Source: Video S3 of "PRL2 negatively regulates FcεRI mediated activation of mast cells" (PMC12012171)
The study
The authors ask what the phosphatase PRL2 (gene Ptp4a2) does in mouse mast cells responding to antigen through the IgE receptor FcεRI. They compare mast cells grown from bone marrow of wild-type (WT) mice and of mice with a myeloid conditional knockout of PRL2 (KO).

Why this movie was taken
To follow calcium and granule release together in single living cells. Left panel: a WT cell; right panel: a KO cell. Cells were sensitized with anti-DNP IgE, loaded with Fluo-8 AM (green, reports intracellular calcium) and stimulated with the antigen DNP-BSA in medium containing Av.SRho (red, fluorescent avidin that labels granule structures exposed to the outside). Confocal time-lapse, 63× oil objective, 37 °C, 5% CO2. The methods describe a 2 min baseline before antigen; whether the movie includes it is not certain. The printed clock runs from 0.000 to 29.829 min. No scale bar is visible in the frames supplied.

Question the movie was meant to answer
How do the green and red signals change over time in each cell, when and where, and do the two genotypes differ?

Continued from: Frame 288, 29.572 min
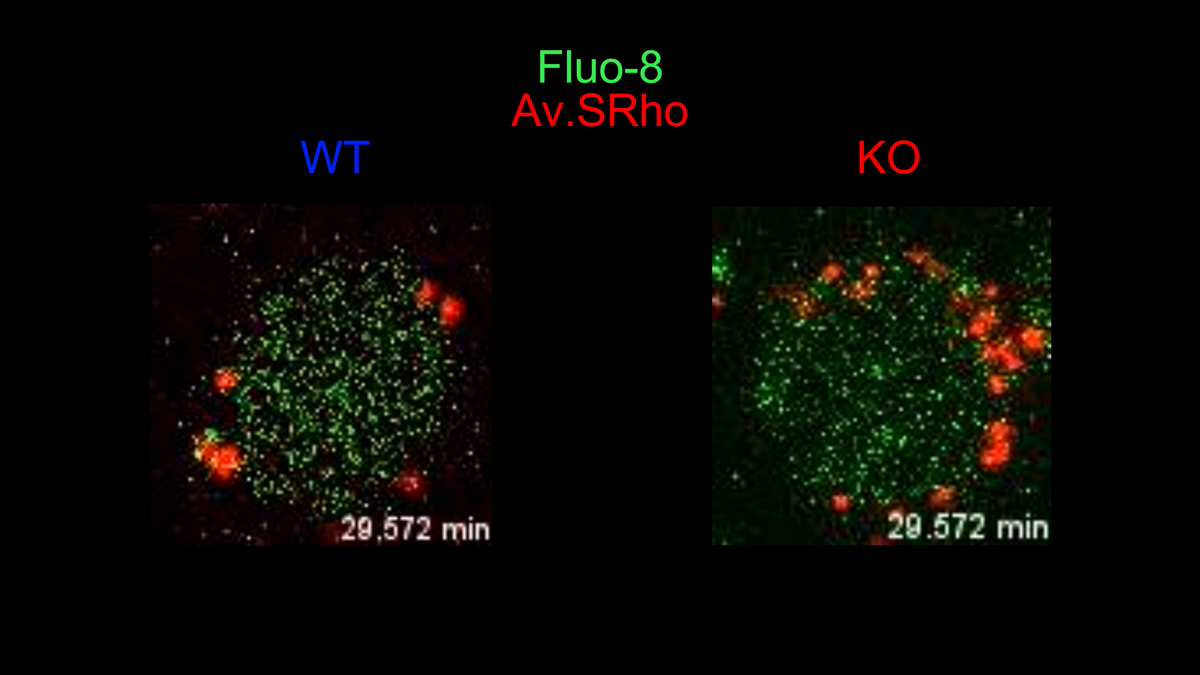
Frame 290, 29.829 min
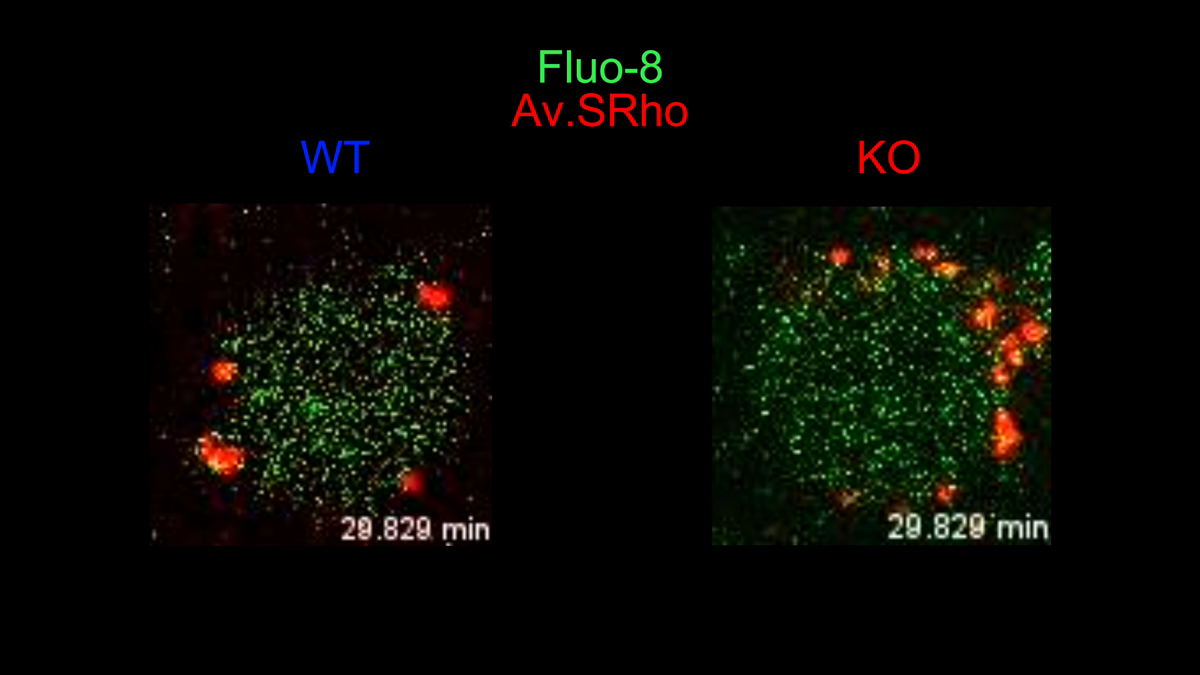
Both cells probably end the recording with exposed granule matrix still attached, and neither shows clear new fusion in this last step. The WT cell's two opposite-flank Av.SRho spots join into one elongated signal, probably neighbouring matrices overlapping in projection, while its left-flank site, older cluster and lower-margin spot remain.

In the KO cell, most sites move slightly the same way, fitting translation or drift. One far-upper spot stays bright as its neighbours blur, and the lower-margin site sharpens as a basal one fades, so tilt or focus probably still governs which matrices are seen. The spot outside the flank pair persists, but its owner remains uncertain.

WT Fluo-8 regains a weak central patch, and both cells still read about 1.6 times their resting signal above background, so the calcium rise of 2.571 min has lasted to the end. Over the movie, both cells raised calcium together and by a similar factor, yet this KO cell exposed matrix earlier and at more sites. That alone would fit PRL2 restraining a step after bulk calcium, but the study's separate calcium recordings (Videos S2 and S4) show a larger or better sustained rise in the KO cell, so an effect on calcium is not excluded. Focus, noise and one cell per genotype leave the cause open.

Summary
In mast cells generally, antigen crosslinks IgE-bound FcεRI, and PLCγ then triggers store calcium release and Orai-mediated entry. With PKC, this calcium drives granule fusion. Fluo-8 reports the calcium; avidin outside the cell binds the anionic granule matrix once fusion exposes it (PMC5996070).

Both cells started without distinct Av.SRho sites and with Fluo-8-poor interiors. Between 2.314 and 2.571 min Fluo-8 above background nearly doubled in both at once, filling the WT interior immediately and the KO interior by about 4.4 min. It then eased to a plateau, still about 1.6 times rest at the end. The KO cell's first lasting Av.SRho spot appeared at about 6.4 min, 4 min after the calcium step, and a second by 9.5 min. The WT cell's first spot appeared near 12.1 min, over 9 min after the step, but was later lost; its durable cluster dates from 14.7 min. By 23.9 min the WT cell carried three sites and the KO cell more, over much of its margin. Spots often persisted, moved and merged or split, as attached matrices would. Exposure therefore probably built up site by site rather than in one burst, although focus changes hid and revealed some sites.

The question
The movie answers largely, for these two cells. Fluo-8 rises first, abruptly, simultaneously and across each cell (compare 2.314 and 2.571 min), and stays raised. Brief flickers ride on it, such as KO at 21.086 min, and one WT spike precedes it at 1.286 min. The relative rise is alike in the two cells.

Av.SRho follows minutes later, almost entirely at the margin, earlier and at more places in the KO cell. Compare 0.000 min (no distinct sites), 18.000 min (one clear WT cluster, several KO sites), 26.229 min (three WT sites, about ten in KO) and 29.829 min (about four WT places, at least twice as many in KO). The WT cell narrows the gap late. The WT panel has the stronger Av.SRho background, so dimmer display is unlikely to explain its fewer spots.

PRL2 loss thus goes with enhanced granule exposure here, without a matching calcium difference. The study's other calcium movies (Videos S2 and S4) show a larger or better sustained KO rise, so this pair cannot place PRL2 before or after calcium. One cell per genotype, one optical plane, unmarked antigen addition and uncertain panel scaling leave the cause open.

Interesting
1. The KO cell's exposed matrices concentrate on its upper edge and one flank, while the opposite flank stays nearly bare (18.000, 28.287 min). Fusion may be polarized, perhaps toward a neighbour or a receptor-rich region. Confidence is moderate for the pattern, low for the cause. Test with z-stacks, labelled FcεRI and microtubules, and isolated cells.

2. Exposed matrices seem to stay attached for minutes, moving along the margin and regrouping. In skin mast cells, IgE and antigen likewise give prolonged exteriorization of granule structures (PMC5996070). Slow dissolution or incomplete fusion could prolong local mediator release. Confidence is moderate; adherent debris is not excluded. Test with a granule-membrane CD63 reporter, a pH-sensitive cargo and avidin washout, comparing genotypes.

3. Calcium steps up together in both cells, yet the first exposure follows after about 4 min in KO and over 9 min in WT (2.571, 6.429, 12.1 min). The slow step probably lies between bulk calcium and fusion, such as granule transport or priming, or in local calcium. Confidence is high for the step, low for a genotype effect on the delay. Test with many cells per genotype, a ratiometric calcium sensor, a granule tracker and ionomycin to bypass the receptor.

